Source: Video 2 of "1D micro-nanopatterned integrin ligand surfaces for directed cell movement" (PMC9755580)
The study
The authors make adhesive stripes, 10 µm wide and 400 µm long, on glass. Each stripe carries gold nanoparticles coated with RGD peptide, which integrins bind; the glass between particles is passivated with PEG. Particle spacing is 50, 80 or 100 nm. They film single rat embryonic fibroblasts (REF52 stably expressing YFP-paxillin) on the stripes.

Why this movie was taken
It is one of three matching movies, one per spacing. From the file order this should be 80 nm, but no label in the frames confirms it. Left: polarized light, showing the cell outline. Right: the nucleus of the same cell, stained with SiR-DNA (far-red, Cy5 channel, shown in white). YFP-paxillin is not shown. Cells adhered for 2 h before filming. One frame every 5 min; the clock (h:min) runs from 00:00 to 06:25. Scale bar 50 µm.

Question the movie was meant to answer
How do the shape, the two ends and the nucleus of a single fibroblast on such a stripe behave over time, if they change at all?

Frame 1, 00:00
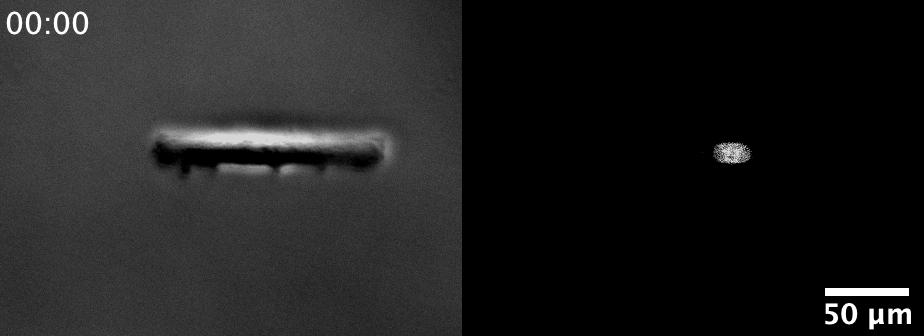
A single REF52 fibroblast is gripping a narrow adhesive track, and it has already spread into a symmetric rod with no obvious front or rear. Its integrins can bind RGD only on the gold particles, because PEG blocks the glass elsewhere. In fibroblasts generally, bound integrins cluster and recruit paxillin and other adaptors, coupling the substrate to actin. Actin polymerization then pushes an end outward while myosin II pulls on the adhesions, and migration requires one end to protrude as the other releases. Particle spacing tests this balance: in earlier work, ligands more than about 60-70 nm apart hindered integrin clustering and weakened adhesions. If the spacing here is 80 nm, adhesions may form but turn over more readily.

After two hours of adhesion, the cell is about 140 µm long, so it covers only part of the 400 µm stripe and has room to move either way. Both ends are blunt and similar, and the nucleus sits almost exactly midway, elongated along the stripe (roughly 23 by 13 µm), probably by lateral confinement and tension from aligned actin. A few short projections jut from one flank, probably membrane probing the passivated glass without gaining a hold. One frame cannot show whether the two ends are in a balanced tug-of-war or simply at rest.

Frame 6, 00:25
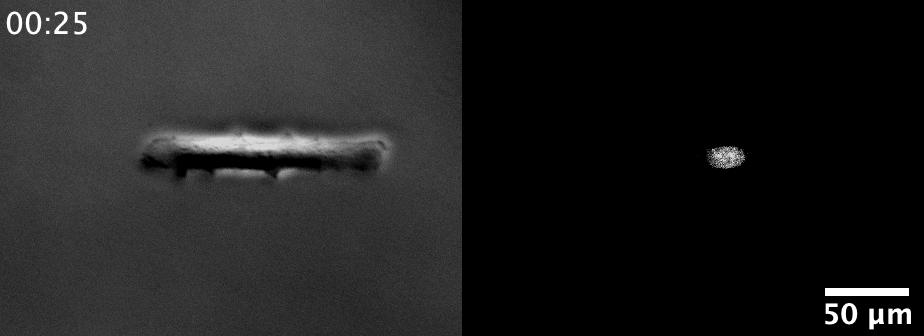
The fibroblast is lengthening slowly, mainly at one end, rather than migrating. Relative to its own flank projections, end A (the one beside the most prominent projection) advances about 5-6 µm while the opposite end, B, gains no more than about 1 µm, so the cell grows from about 140 to nearly 150 µm. By the last frame end A has a tapered tip, as expected if actin polymerization is outpacing retraction there and new integrin contacts hold the gain. End B probably keeps its adhesions, so nothing releases to let the body follow.

The whole cell, projections included, slides about 2 µm toward A and about 2 µm sideways off its line. A cell bound to a stripe should not shift sideways, so this is probably stage drift. Discounting it, the nucleus moves only about 1-1.5 µm toward A, too little to show a pull from that end.

The flank projections last the full 25 minutes with little change, so the earlier idea of membrane probing without a hold looks less likely; they may be anchored at stray adhesive spots. It is too early to call A a front.

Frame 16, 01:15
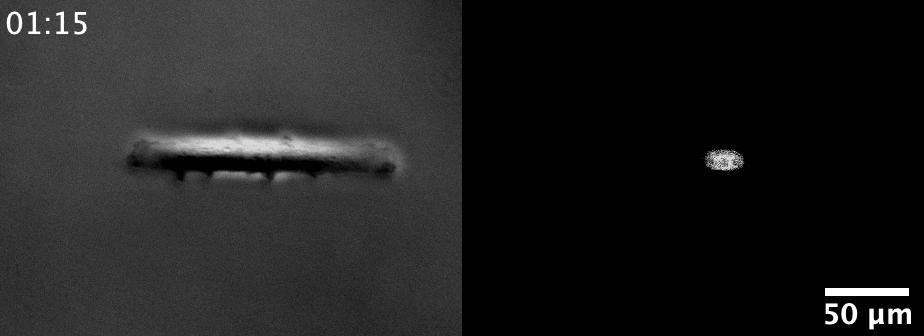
The fibroblast is now stretching from both ends while its middle stays put, so end A has not become a front. End A gains about 6 µm, early on and again near 01:15 with little progress between. End B, which had been holding, creeps out about 5-6 µm, mostly by 01:00. The cell reaches roughly 160 µm. The ends look lower in relief than the middle, consistent with thin lamellae in which actin polymerization pushes forward and new integrin contacts hold the gain. Neither end releases, so the work goes into spreading.

The nucleus and the main flank projections slide together toward A by about 1.5 µm, mostly by 00:45, as in a continuing stage drift, and then stay put; relative to the projections the nucleus barely moves. Near-equal pulls from the two ends would keep the nucleus centred, though a slack nucleus would look the same. The persistent projections, plus a small new one toward B, again suggest anchorage beside the track. Retained adhesion at both ends probably prevents polarization, but paxillin is not shown here.

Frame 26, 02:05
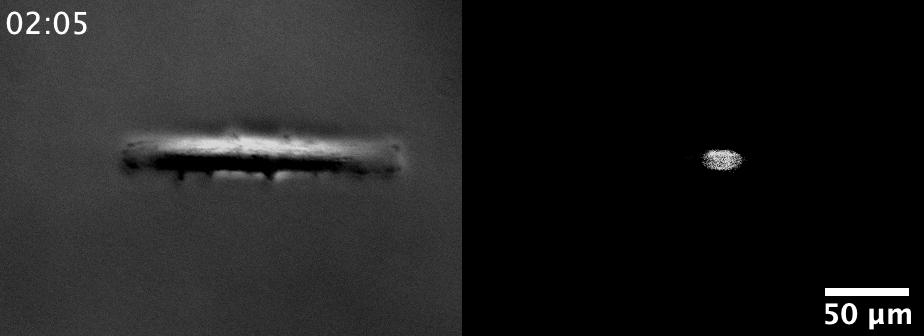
The fibroblast is still spreading from both ends, but more slowly, and neither end has released. It gains only about 6-7 µm in 50 minutes, roughly half the previous gain, reaching about 166 µm. End B is active rather than quiet: a curved ridge, probably a membrane ruffle, rises at its tip around 01:25. The tip then squares off and edges out about 3 µm, mostly by 01:40. End A advances a similar distance, mainly between 01:30 and 01:50, then stalls. Actin polymerization is probably still pushing at both tips, with new integrin contacts securing small gains, while rising tension or limited membrane and cytoplasm slows further stretching.

The main flank projections stay fixed, and the nucleus keeps its shape and remains within about 1 µm of the cell's middle. Symmetric growth would keep the nucleus central even without strong opposing pulls. The equal gains weaken the case for either end becoming a front. If spacing is weakening adhesion, it has not yet caused detachment at either end.

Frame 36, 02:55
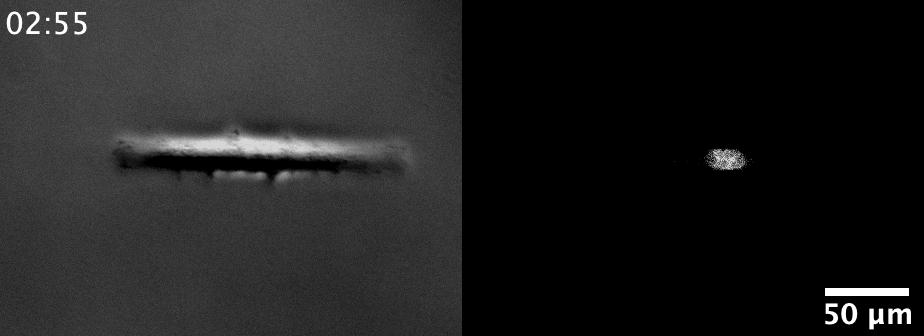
The fibroblast is still spreading both ways without polarizing, and gains perhaps another 6-8 µm, to roughly 173 µm. End A makes most of its 4-5 µm advance by 02:20, then fluctuates; end B edges out about 2-3 µm. The gain is similar to the previous interval's, so spreading has not clearly slowed further. Actin polymerization is probably still slightly outpacing retraction at both tips, with integrin contacts retaining the gains.

The nucleus drifts about 2 µm toward B, gradually after 02:20, although A gained more. It keeps its shape and remains near the cell's middle, so this could be a small imbalance in actomyosin pull or internal rearrangement, not the start of migration.

The flank projection nearest A is still distinct at 02:45 but has shrunk to a trace by 02:55, while the central one persists. Earlier notes treated these as fixed anchors; at least this one is reversible, probably retracting as a weak side attachment lets go or cortical tension pulls it in.

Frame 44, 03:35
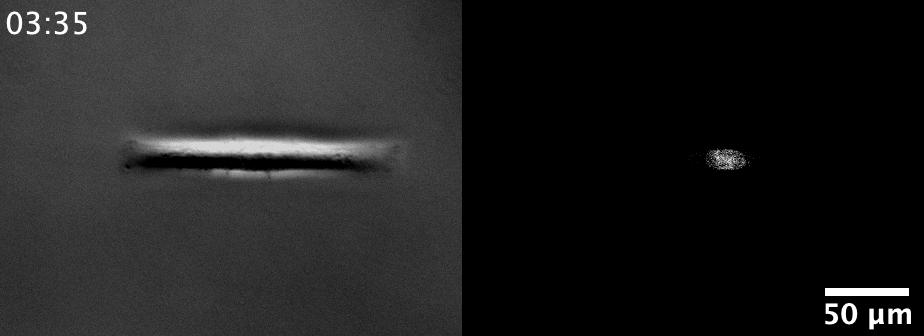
The fibroblast has changed from net spreading to slow shortening, with both tips pulling back. Its length falls from about 173 to 162 µm. End A gives up about 5-6 µm, steadily from around 03:10, and end B a similar amount, less steadily. From 03:20 the tips look flared and notched, as if corner adhesions hold while the membrane between them is pulled inward. Actomyosin contraction now probably outpaces actin-driven protrusion, with weak adhesions slipping or turning over; the gradual pace argues against one end detaching suddenly.

The nucleus wobbles by a few micrometres but ends where it began, so two-sided shortening produces no net migration. Its SiR-DNA signal also fades steadily, by about a quarter; bleaching or the nucleus leaving focus could do this, so it is not evidence for a change in the chromatin.

The flank projection near A is back by 03:00, so its earlier fading was not a lasting release. It and the central projection persist until 03:30, then nearly vanish together by 03:35, as does a small, changing bulge on the opposite flank. End A's corner stays crisp in that same frame, so loss of focus alone is an unlikely explanation. Rising cortical tension drawing in the sides is more likely.

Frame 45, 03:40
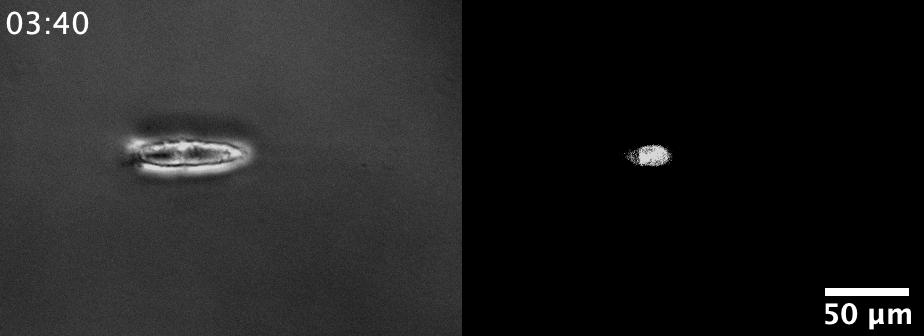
End B has let go, and the fibroblast has recoiled toward end A, breaking its long symmetry in a single five-minute step. B's tip sweeps back about 85-90 µm, at least 17 µm/min, and the cell shortens from about 162 to 75 µm. The flared corners at A stay almost in place, so adhesions there are probably holding and this is not stage drift. B's integrin contacts probably failed under actomyosin tension, releasing stored elastic strain, with myosin contraction adding to the pull. They could have failed because widely spaced ligands hold weakly, or because the cell is dismantling its adhesions to round up, as cells do at mitotic entry (PMC9106588).

The nucleus is carried about 45 µm toward A and again sits near the cell's middle. Its signal brightens sharply but it is not yet more compact: a dim, tapered extension points toward A and makes the signal longer than before, as if the nucleus is still being dragged or deformed. The cell's thicker, rounder-ended look fits release of stretch; focus may add to the brightening.

The earlier slow two-sided shortening now looks like a prelude to this detachment, and the flank contacts may have gone with it. The body has moved, but A has not advanced, so sustained polarity remains unproven.

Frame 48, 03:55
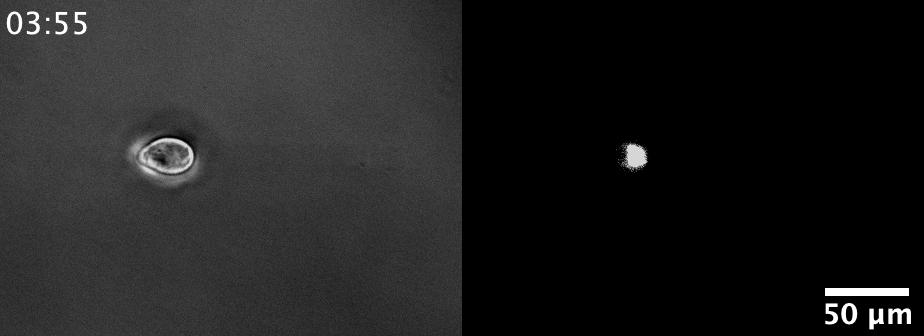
The fibroblast is rounding up after losing its hold at B, so the recoil has not become migration toward A. It shortens from about 75 to 35 µm while widening from about 16 to 22 µm. B's side retracts about 19 µm in the first five minutes, then about 7 µm per step, the slowing expected as stored tension runs down and cortical actomyosin contraction finishes the work. A's flared corners shrink into a narrow tail that the body has mostly absorbed by 03:55. That last anchorage is therefore weakening, although A's edge retreats by less than 10 µm.

The nucleus moves about 10 µm toward A and shortens to a nearly round, bright mass, as expected when stress-fibre tension and lateral confinement relax.

Entry into mitosis could also explain the rounding and compact DNA, but the saturated signal hides any chromosomes. Death looks less likely, with no visible blebbing or nuclear fragments. Division or respreading would separate these possibilities.

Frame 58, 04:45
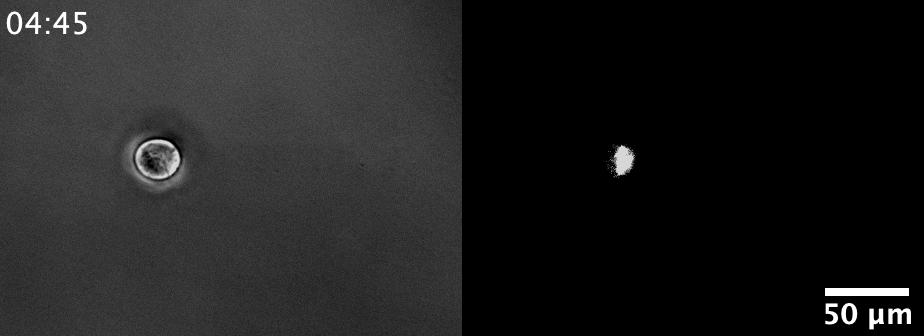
The fibroblast is holding as a ball, and its DNA is reshaping in a way that makes mitosis more likely. Cortical actomyosin finishes the rounding early: A's tail is gone by 04:05, and the cell is nearly circular, about 27 µm across, from 04:10. The nuclear mass moves about 8 µm toward A by 04:05, then stays nearly still.

The SiR-DNA signal changes more slowly, from a nearly round mass to a bar across the stripe, roughly 11 by 18 µm, by 04:20-04:30. It could be chromosomes aligning on a metaphase plate, with a spindle along the stripe; in other adherent cells, earlier adhesion geometry often orients spindles this way (PMC4910015). Saturation hides individual chromosomes, and a deformed interphase nucleus could look similar.

If this is mitosis, the shortening from 03:10 and B's release probably reflect adhesion disassembly at mitotic entry rather than weak integrin clustering on sparse ligand. No DNA separation or furrow is visible yet.

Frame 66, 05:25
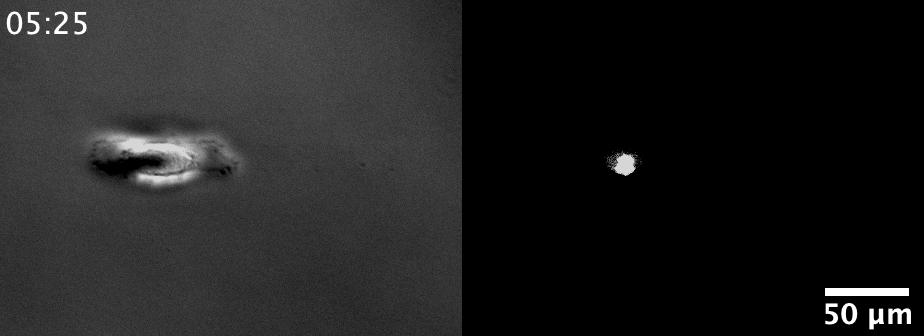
The fibroblast leaves its rounded state and respreads, as expected at mitotic exit, but division is still unproven. It stays round with its DNA as a bar until 05:00. By 05:05 the SiR-DNA bar has become a compact spot about 11 µm wide while the cell lengthens slightly along the stripe; that abrupt, coupled change fits anaphase onset. The smaller signal could be one chromosome set, with the other out of focus on a tilted spindle, but a rotated plate or exit without division also fits. No second DNA mass or definite furrow appears, only a slight flank indentation at 05:10.

Small protrusions appear at both poles by 05:10, and spreading then takes the outline to about 65 µm by 05:20 and 90 µm by 05:25, far faster than the earlier creep. Rebuilt integrin contacts and renewed actin protrusion probably drive this; retraction fibres often guide such respreading in other cells. A sharp oval over blurred, spreading material could be a second daughter or the same cell's thick body. The ligand track still supports adhesion, including toward B, so the earlier release probably reflected mitotic entry more than inadequate spacing.

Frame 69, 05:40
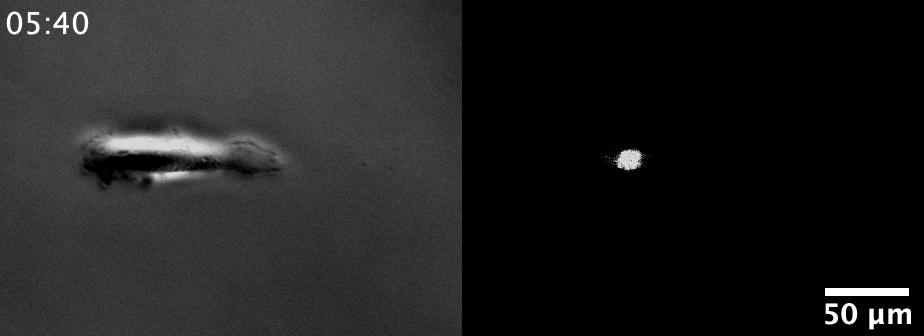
The fibroblast continues respreading, now mainly toward B, so its two ends have become unequal. B advances about 28 µm, in steps of roughly 14, 9-10 and 4 µm, and forms a thin fan beyond a narrower neck. A gains only about 4-5 µm, mostly by 05:35. Actin polymerization with fresh integrin contacts probably drives the fan, slowing as tension builds. The cell reaches about 125 µm. It could be polarizing toward B, but A has not released, so this is still spreading.

The SiR-DNA mass moves only about 2 µm toward B, leaving it some 10 µm on A's side of the middle: the fan has outrun the nucleus. The mass broadens slightly and turns grainier, consistent with chromatin decondensing after mitosis, though focus could contribute.

The sharp oval flattens into the elongating body, and still no second DNA mass appears. That favours one thick cell body, without excluding an overlapping daughter. New small projections on A's flank resemble the earlier off-track contacts.

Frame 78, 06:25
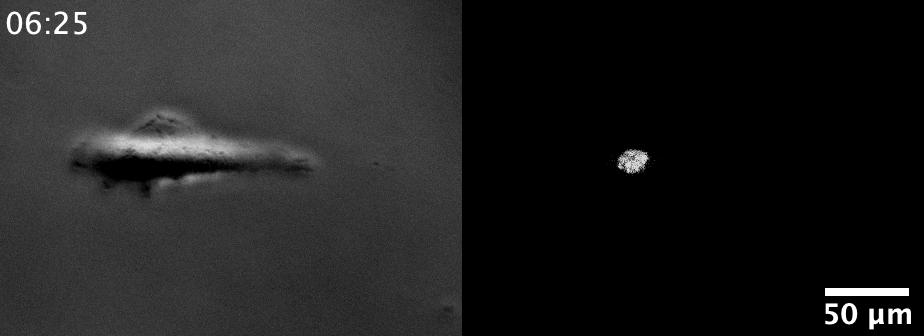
The fibroblast keeps rebuilding its stretched form without becoming migratory as the movie ends: both ends advance and neither releases. Its length rises from about 125 to nearly 150 µm. B gains about 18 µm in bursts, roughly half of it in the last five minutes, as its fan narrows to a taper; A gains about 7 µm. Actin-driven protrusion and new integrin contacts probably hold these gains.

A ruffled protrusion beside the nucleus grows from a small bump at 06:10 to a fan reaching about 14 µm from the flank by 06:25. Probably it is actin-rich membrane lifting or probing over PEG, since contacts there should be poor.

The SiR-DNA mass enlarges from about 15 by 12 to 19 by 14 µm, supporting decondensation. It shifts only about 2 µm toward B, so it lags farther behind the middle. No second nucleus appears, so completed division remains unproven. The nucleus's net displacement toward A came from release and rounding, not sustained crawling.

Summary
The fibroblast spreads along its stripe by coupling integrins on RGD particles to actin: polymerization extends the ends, while myosin pulls against the adhesions. From 00:00 to 02:55 it crept outward, first mainly at A and then at both ends, from about 140 to 173 µm, with its nucleus near the middle. After 03:10 both tips drew back. Between 03:35 and 03:40 end B released, and the cell recoiled toward A to about 75 µm, carrying its nucleus. By 04:10 it was a ball, and its DNA then formed a bar across the stripe until 05:00. The DNA became compact at 05:05 and the cell respread, reaching nearly 150 µm at 06:25.

Mitotic entry, which in other cells dismantles adhesions and rounds the cell (PMC9106588), probably explains this sequence better than migration. No chromosome separation, furrow or second DNA mass confirms division. Respreading shows that the stripe still supported adhesion, but one movie cannot isolate the effect of spacing.

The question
The movie partly answers it. Shape, ends and nucleus all change, but directed crawling is not seen. While spread, the cell is nearly symmetric, with two slowly advancing ends and a central nucleus (00:00, 02:05). It then loses one end, recoils and rounds (03:40, 04:45), and respreads with a tapered B end and an off-centre nucleus (06:25). Allowing for a few micrometres of early stage drift, the nucleus finishes about 55 µm and the cell's middle about 45 µm toward A, through asymmetric release and respreading. The third movie of the set shows what crawling looks like: a cell with a broad front and thin tail carries its nucleus more than 150 µm one way without becoming a ball. Whether this cell's behaviour reflects mitosis or ligand spacing is not settled by this movie alone: paxillin is not shown, the spacing is unlabelled, and the movie ends during respreading.

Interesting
First, the rounded cell respread with only one visible nucleus, which by 06:25 was about as large as at the start. The cell in the first movie of the set did the same: recoil, a ball, a DNA bar across the stripe, then respreading around one round nucleus. Two such cells make a daughter hidden by overlap less likely and exit from mitosis without division more likely. SiR-DNA is a plausible cause: with imaging light it entangles chromosomes and obstructs segregation and cytokinesis in human cell lines (PMC10509460). I am fairly confident of mitosis and moderately confident that division failed; confocal stacks with labelled tubulin, DNA-content measurement and an unstained control would test this.

Second, the DNA bar lay across the stripe after the cell had become round. The spindle may have remembered the adhesion axis, as edge retraction during rounding guides it in other cells (PMC4910015). I am moderately sure, from this cell and the one in the first movie; imaging spindles and retraction fibres across many cells, or cutting the fibres by laser, would test it.

Third, flank projections recurred at several times, and a broad fan grew beside the nucleus by 06:25. They could mark leaky passivation or unattached ruffles. Confidence is low; paxillin TIRF imaging, with particle mapping by electron microscopy, would distinguish them.

